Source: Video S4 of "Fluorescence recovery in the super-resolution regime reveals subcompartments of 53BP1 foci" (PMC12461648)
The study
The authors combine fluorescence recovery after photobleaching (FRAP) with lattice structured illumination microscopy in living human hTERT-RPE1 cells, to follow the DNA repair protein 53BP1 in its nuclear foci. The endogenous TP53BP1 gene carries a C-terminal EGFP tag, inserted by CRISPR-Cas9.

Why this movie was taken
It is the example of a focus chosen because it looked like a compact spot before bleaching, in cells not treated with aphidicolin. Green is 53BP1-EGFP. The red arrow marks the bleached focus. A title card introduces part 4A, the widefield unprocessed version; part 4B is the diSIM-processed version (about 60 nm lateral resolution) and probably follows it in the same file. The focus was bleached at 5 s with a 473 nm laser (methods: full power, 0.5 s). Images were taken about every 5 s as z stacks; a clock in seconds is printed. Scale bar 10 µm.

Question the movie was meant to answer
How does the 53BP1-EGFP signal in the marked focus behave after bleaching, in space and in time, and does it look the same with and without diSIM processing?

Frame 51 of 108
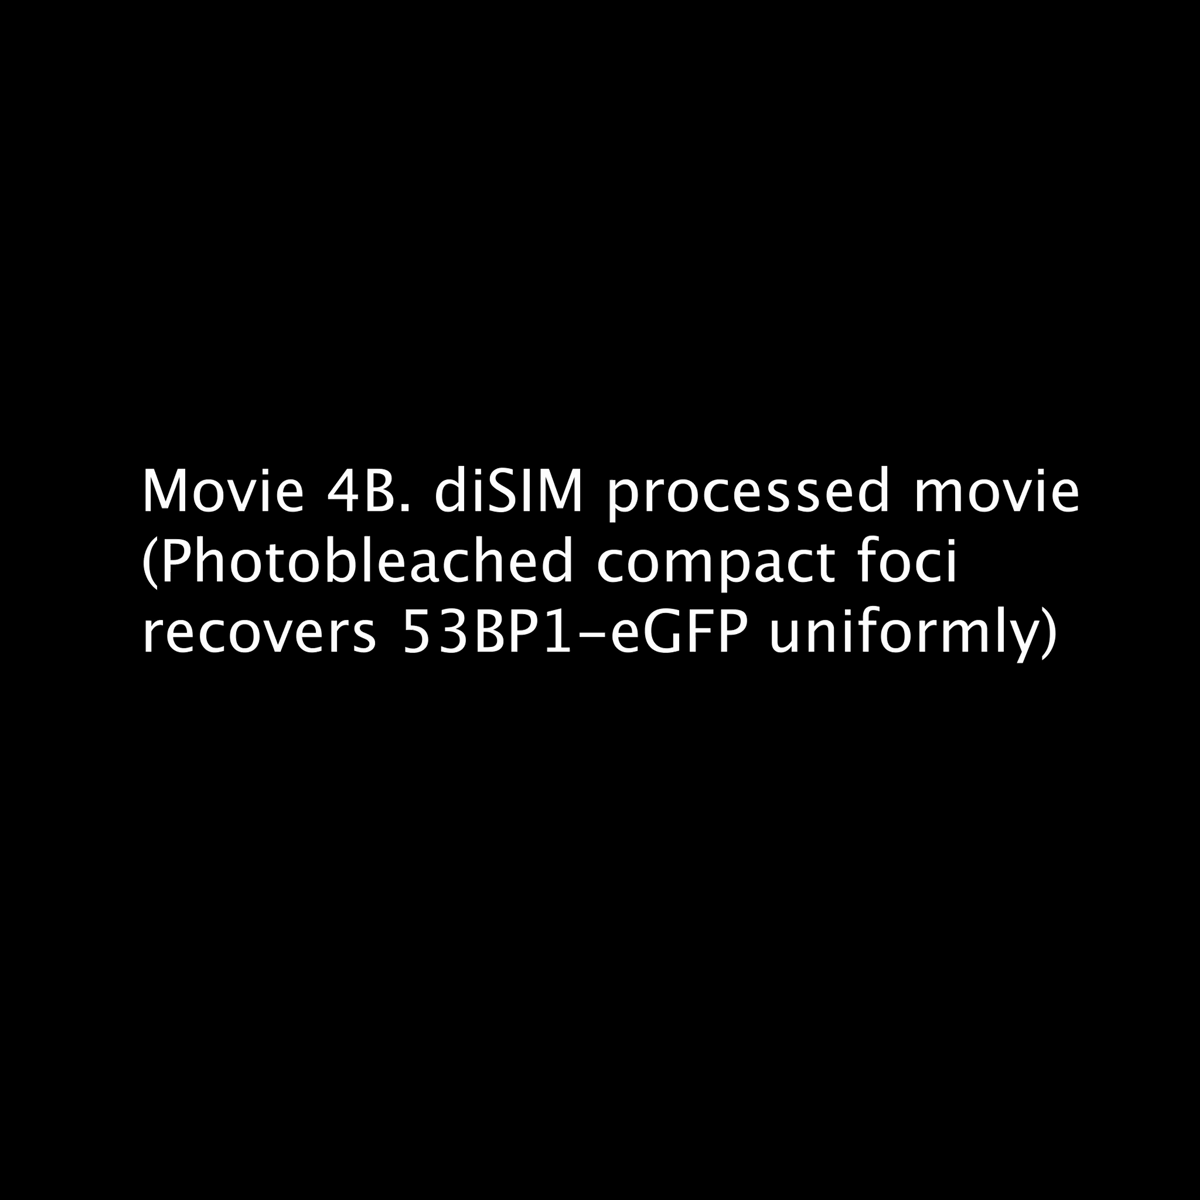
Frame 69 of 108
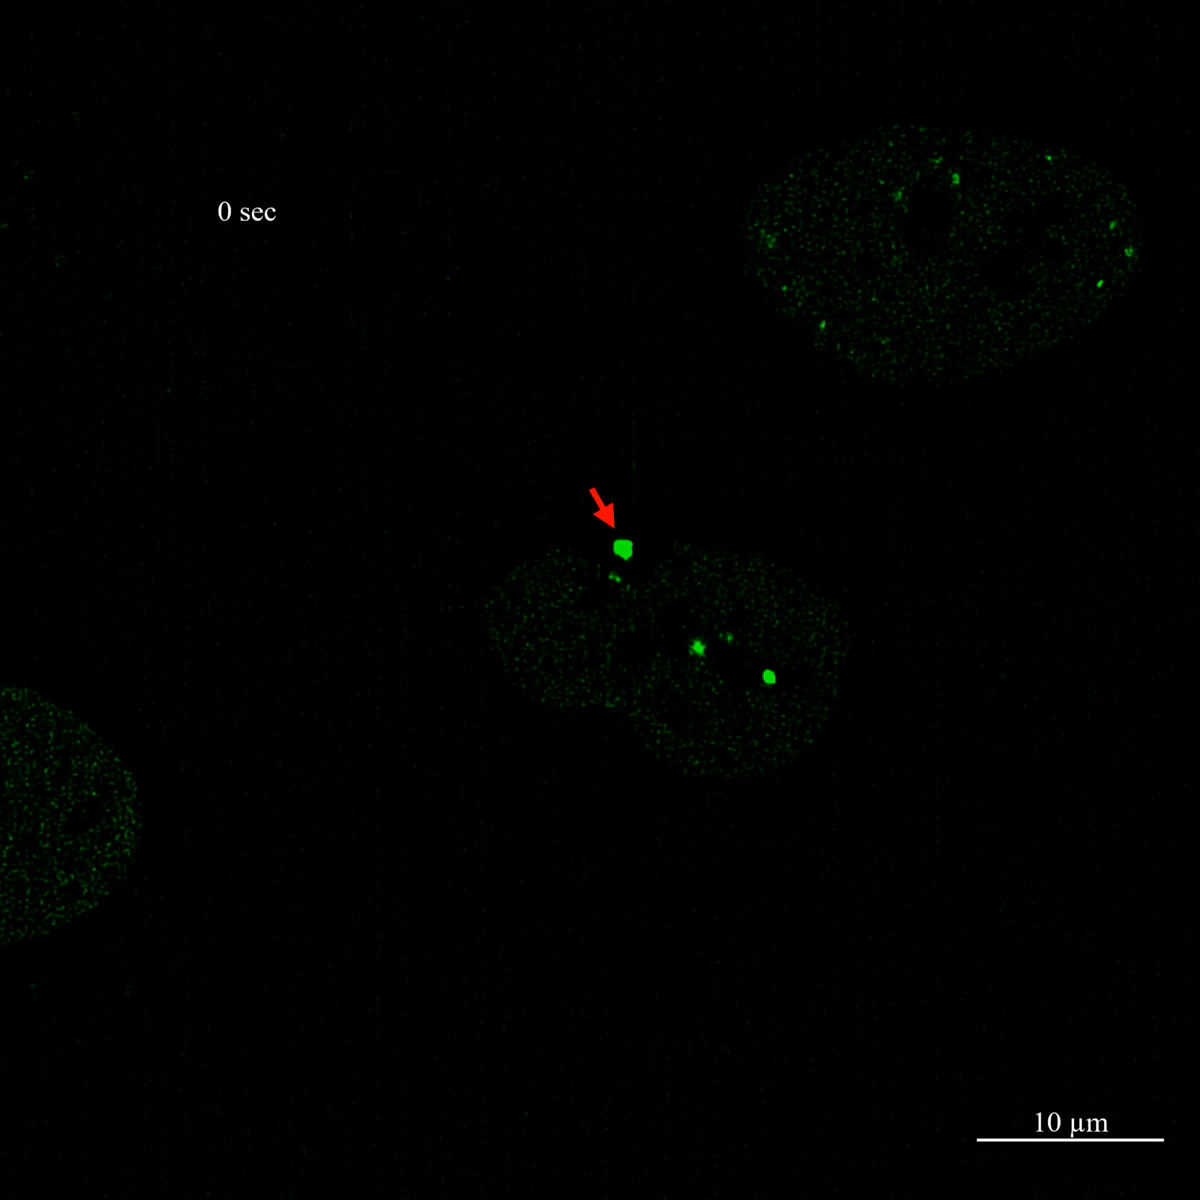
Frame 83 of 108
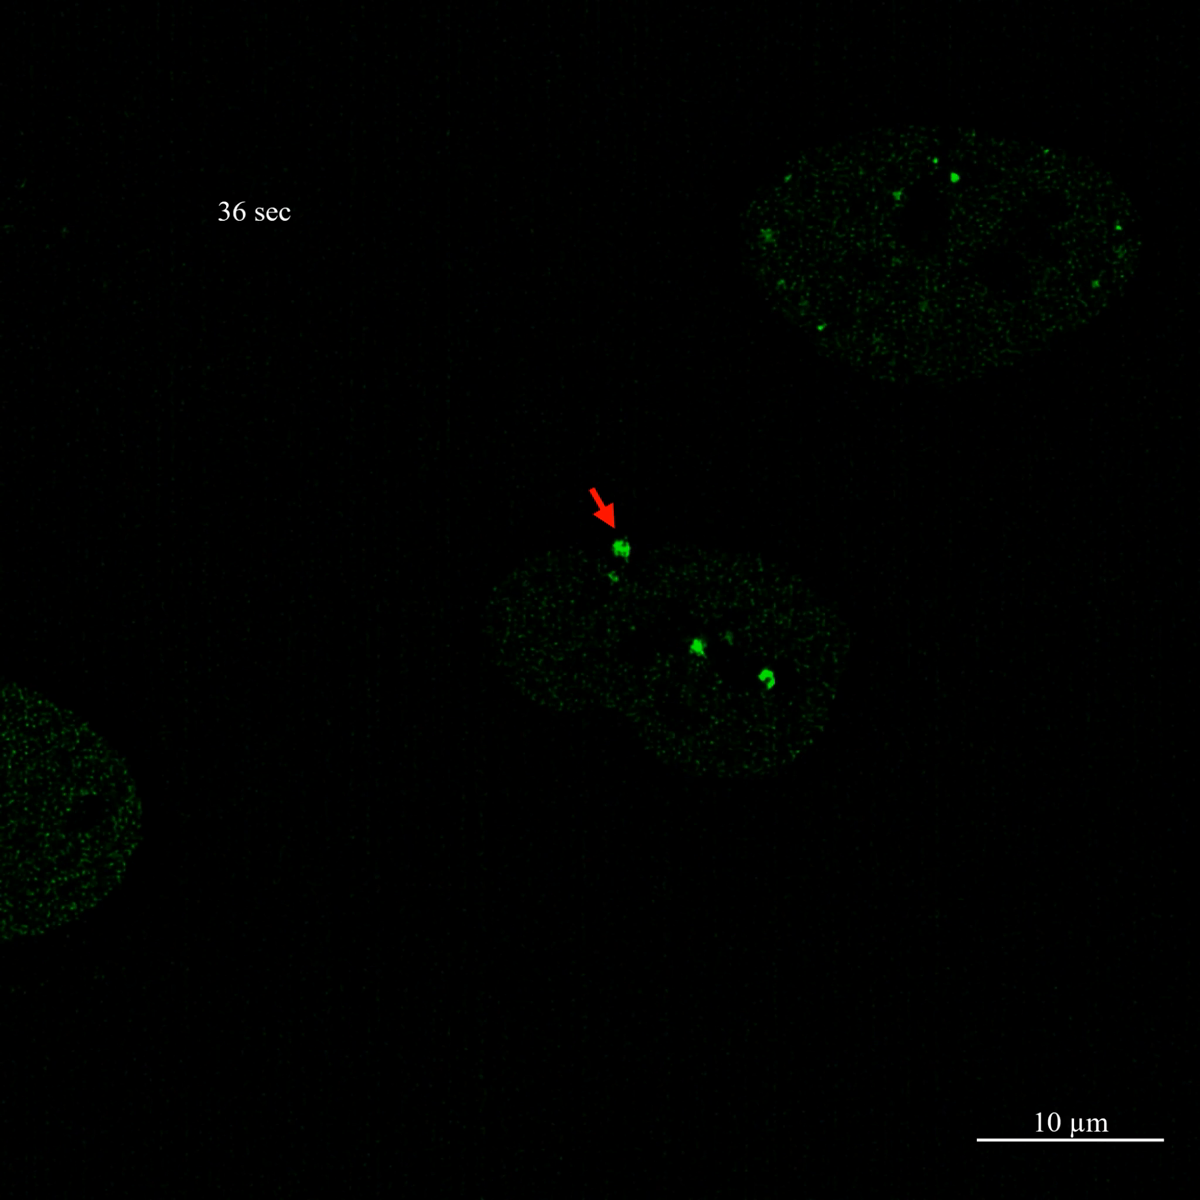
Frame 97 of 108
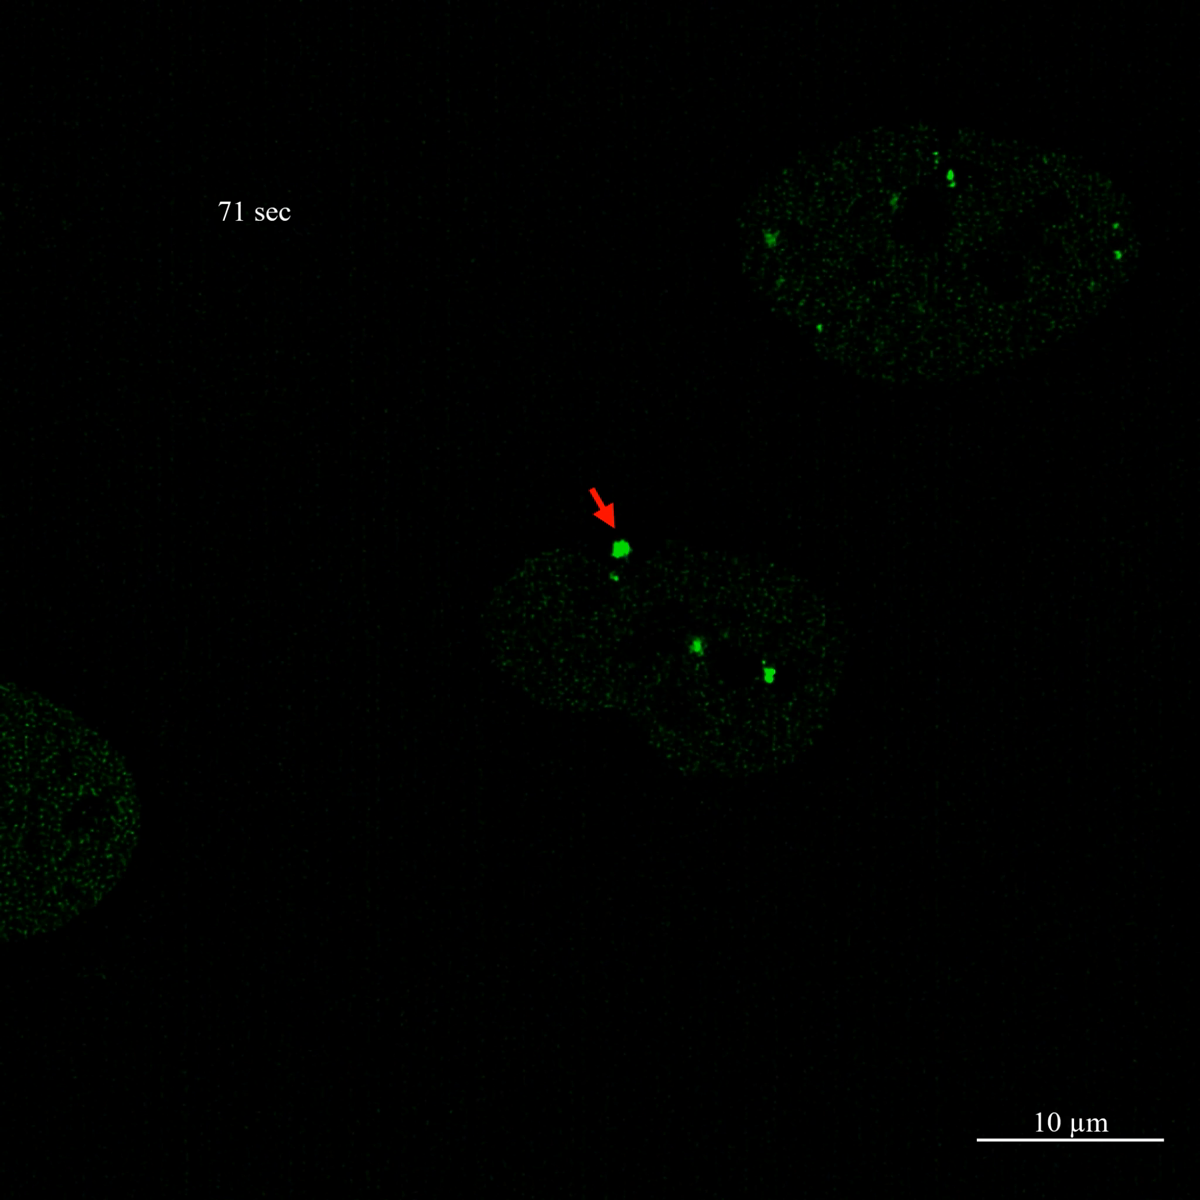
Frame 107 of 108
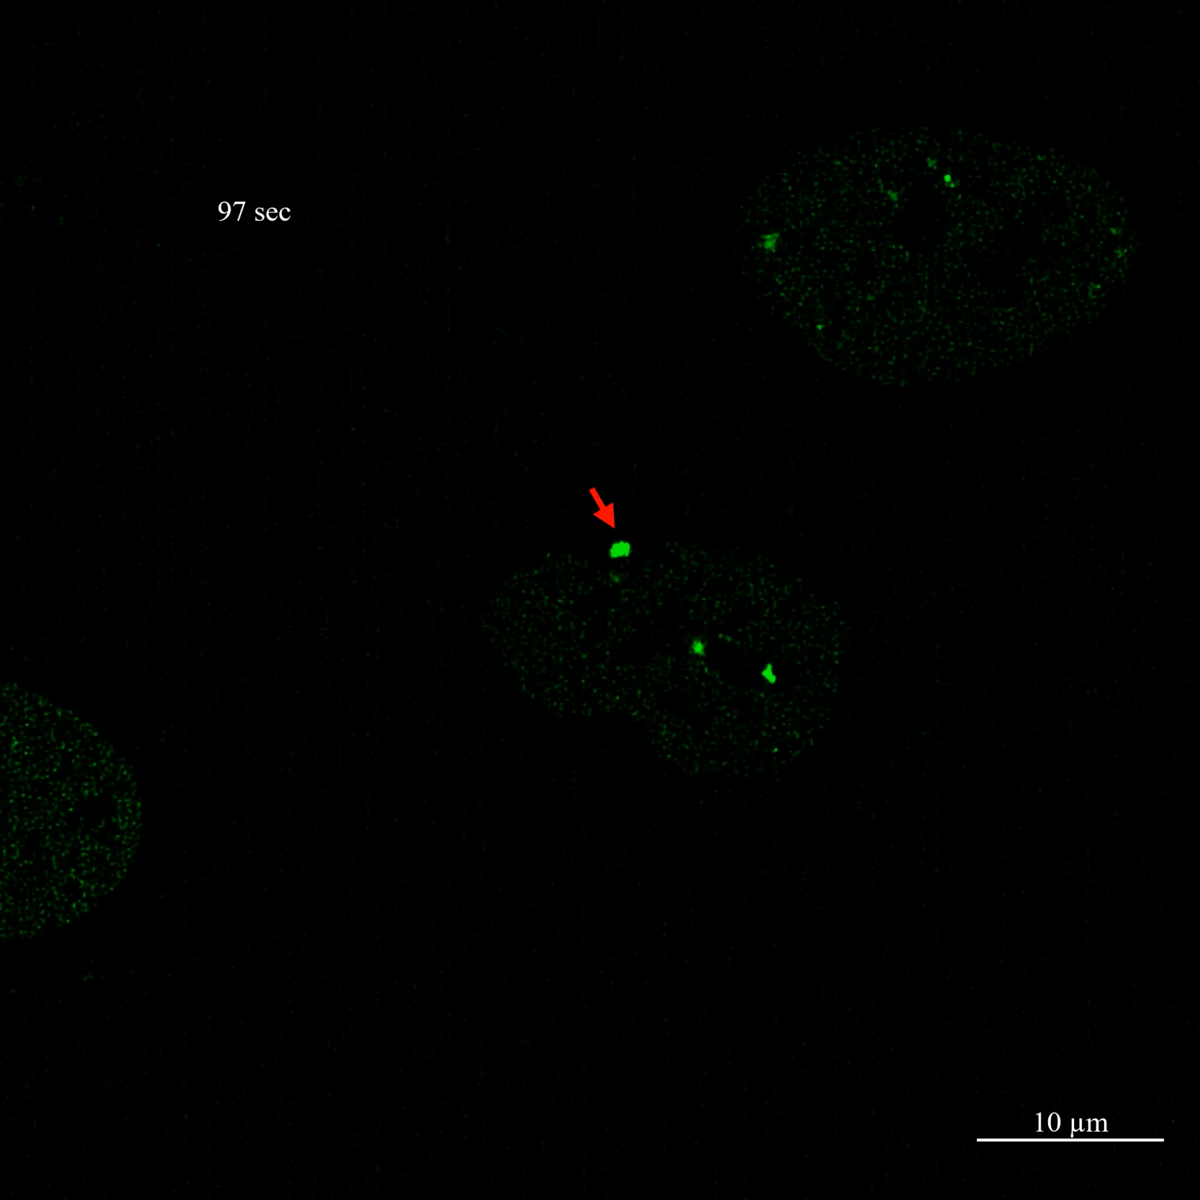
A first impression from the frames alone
An unbleached 53BP1 focus repeatedly opens, notches and pinches within 5 to 10 s without dividing. Seen: in diSIM this focus is angular at 10 s, C-shaped at 25 and 36 s, closed at 41 s, elongated at 56 s, waisted with a small speck at 71 s, two-lobed at 81 s, and wedge-shaped at 97 s. Widefield shows matching small shifts and an elongation at 56 s, and the other large focus in the same nucleus moves much less. Known: 53BP1 foci can contain several nanodomains and can behave partly like condensates. Inference: two or more chromatin subdomains may be flexing or rotating against each other under a shared 53BP1 coat. Alternatives are condensate shape fluctuation, or reconstruction exaggerating slight drift.

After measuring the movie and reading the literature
An unbleached DNA-repair focus keeps changing shape
In the movie chosen to show a compact DNA-repair spot, one of the two other large spots in that nucleus, never bleached, changes outline every five seconds; the paper already describes such shape-changing 'amorphous' spots, and the movie cannot say whether this one deforms, tumbles or moves in depth.

53BP1 collects on damaged chromatin in foci. The authors show this movie as a compact focus that recovers evenly after bleaching. The first reader looked at another focus in the nucleus, C, and saw it open, notch and pinch. What would settle the cause, a full z stack, fixed cells processed the same way and a chromatin label, is not available here, so the cause is untested.

The observation itself holds, for one of the two large unbleached foci in one nucleus. C starts round and takes a new outline nearly every 5 s; B keeps its form. Consecutive outlines overlap by a median of 0.64 in C and 0.78 in B, and C steps 91 nm against 32 nm. Whether C ever divides depends on threshold.

Is it made by processing? The coarse part is not. After centring and detrending, blurred diSIM shapes resemble widefield images of the same moment (r=0.46, shuffled 0.00±0.07). The same test passes in 6 of 6 foci in other movies. One of those is a very stable focus, so passing does not by itself mean large reshaping. The two versions also share raw data, so real motion in depth is not excluded, and the fine notches are visible only after processing.

Depth is the serious rival. The widefield peak of C falls by a third and it widens, while B does not. The same nucleus before bleaching is drawn three ways: C is round in the movie, an elongated wedge in Figure 2A where B is dim, and tailed in Figure S3A. I infer different planes or projections. A lumpy body turning or sinking could produce much of the change. Flexing of chromatin subdomains is neither supported nor refuted.

The behaviour recurs but is the minority: 3 of about 15 tracked foci in the two other diSIM movies are as unstable, one in an untargeted nucleus. Bleaching is therefore not required.

The paper already contains the phenomenon. It defines amorphous foci by contours that stretch and collapse, and says compact and amorphous foci can share a nucleus; Figure S1D shows this at 5 s intervals without bleaching. What is left is small: the compact example nucleus itself holds an amorphous-like focus. It is visible with changing outline in Figure S3A, unremarked, and cropped out of Figure 2B. As the paper compares foci number and nuclear size between cells grouped by the bleached focus, this one nucleus is a reminder that the label belongs to a focus, and perhaps to a plane, rather than to a cell.

I judge this a real, already reported behaviour with an undecided mechanism.

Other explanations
Main driver of the change in C, n=1 focus: (1) rigid lumpy body rotating or moving through focus, about 45%. For: defocus-like broadening of C only, different pre-bleach outlines in Figures 2A and S3A, 91 nm steps, planes 0.5 µm apart. Against: area stays 98-156 px and elongation jumps within 5 s. (2) Chromatin subdomains flexing under a shared 53BP1 coat (reader's inference), about 20%. For: bilobed and C shapes, known substructure of repair foci. Against: no chromatin marker, lobes cannot be followed between frames. (3) Condensate surface fluctuation, about 10%. For: reported liquid-like behaviour. Against: no lasting return to a round outline after 5 s. The rest is a mixture or unknown. (4) Separately, diSIM artefact: about 25% for the fine notches, under 5% for the coarse changes. For: out-of-focus light is a documented source of SIM artefacts (PMC5111067), C is hazy and moving, display is clipped. Against: matched residuals in C and in 6 of 6 foci elsewhere. (5) Stage drift: rejected, C moves relative to B. (6) Damage from bleaching: not required, since one unstable focus lies in an untargeted nucleus and Figure S1D had no bleaching.

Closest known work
Nearest: the source itself, PMC12461648 (opened): same cells, same 5 s interval, amorphous and compact foci in one unbleached nucleus. Left as new: only that this individual focus, in the compact example, behaves so, and the matched widefield-diSIM measurement. Others: PMC9340495 (opened), at least three subcompartments in repair foci; supports lumpy foci, no seconds-scale shape change in the passages read. PMC5111067 (opened), out-of-focus light causes SIM artefacts; bears on the rival. PMC5240115 (not opened, abstract opening only), STED nanostructures of about 129 nm in irradiation foci. The source's reference 10 on fusion and rare fission of droplet-like foci was not found in the search.

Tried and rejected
Stage drift: relative motion C minus B agrees between widefield and diSIM, r=0.84 and 0.88. Repeated time points: none. Pure reconstruction noise for coarse changes: rejected by the matched test. Irregularity against widefield dimming: not significant for C (Spearman 0.41, p=0.07). Richardson-Lucy deconvolution of widefield: coarse agreement by eye in a few frames, edge artefacts visible, not used as proof. A first attempt at the matched test in the other movies failed to find time points and was repaired. Tracks on clock and scale-bar text were discarded.

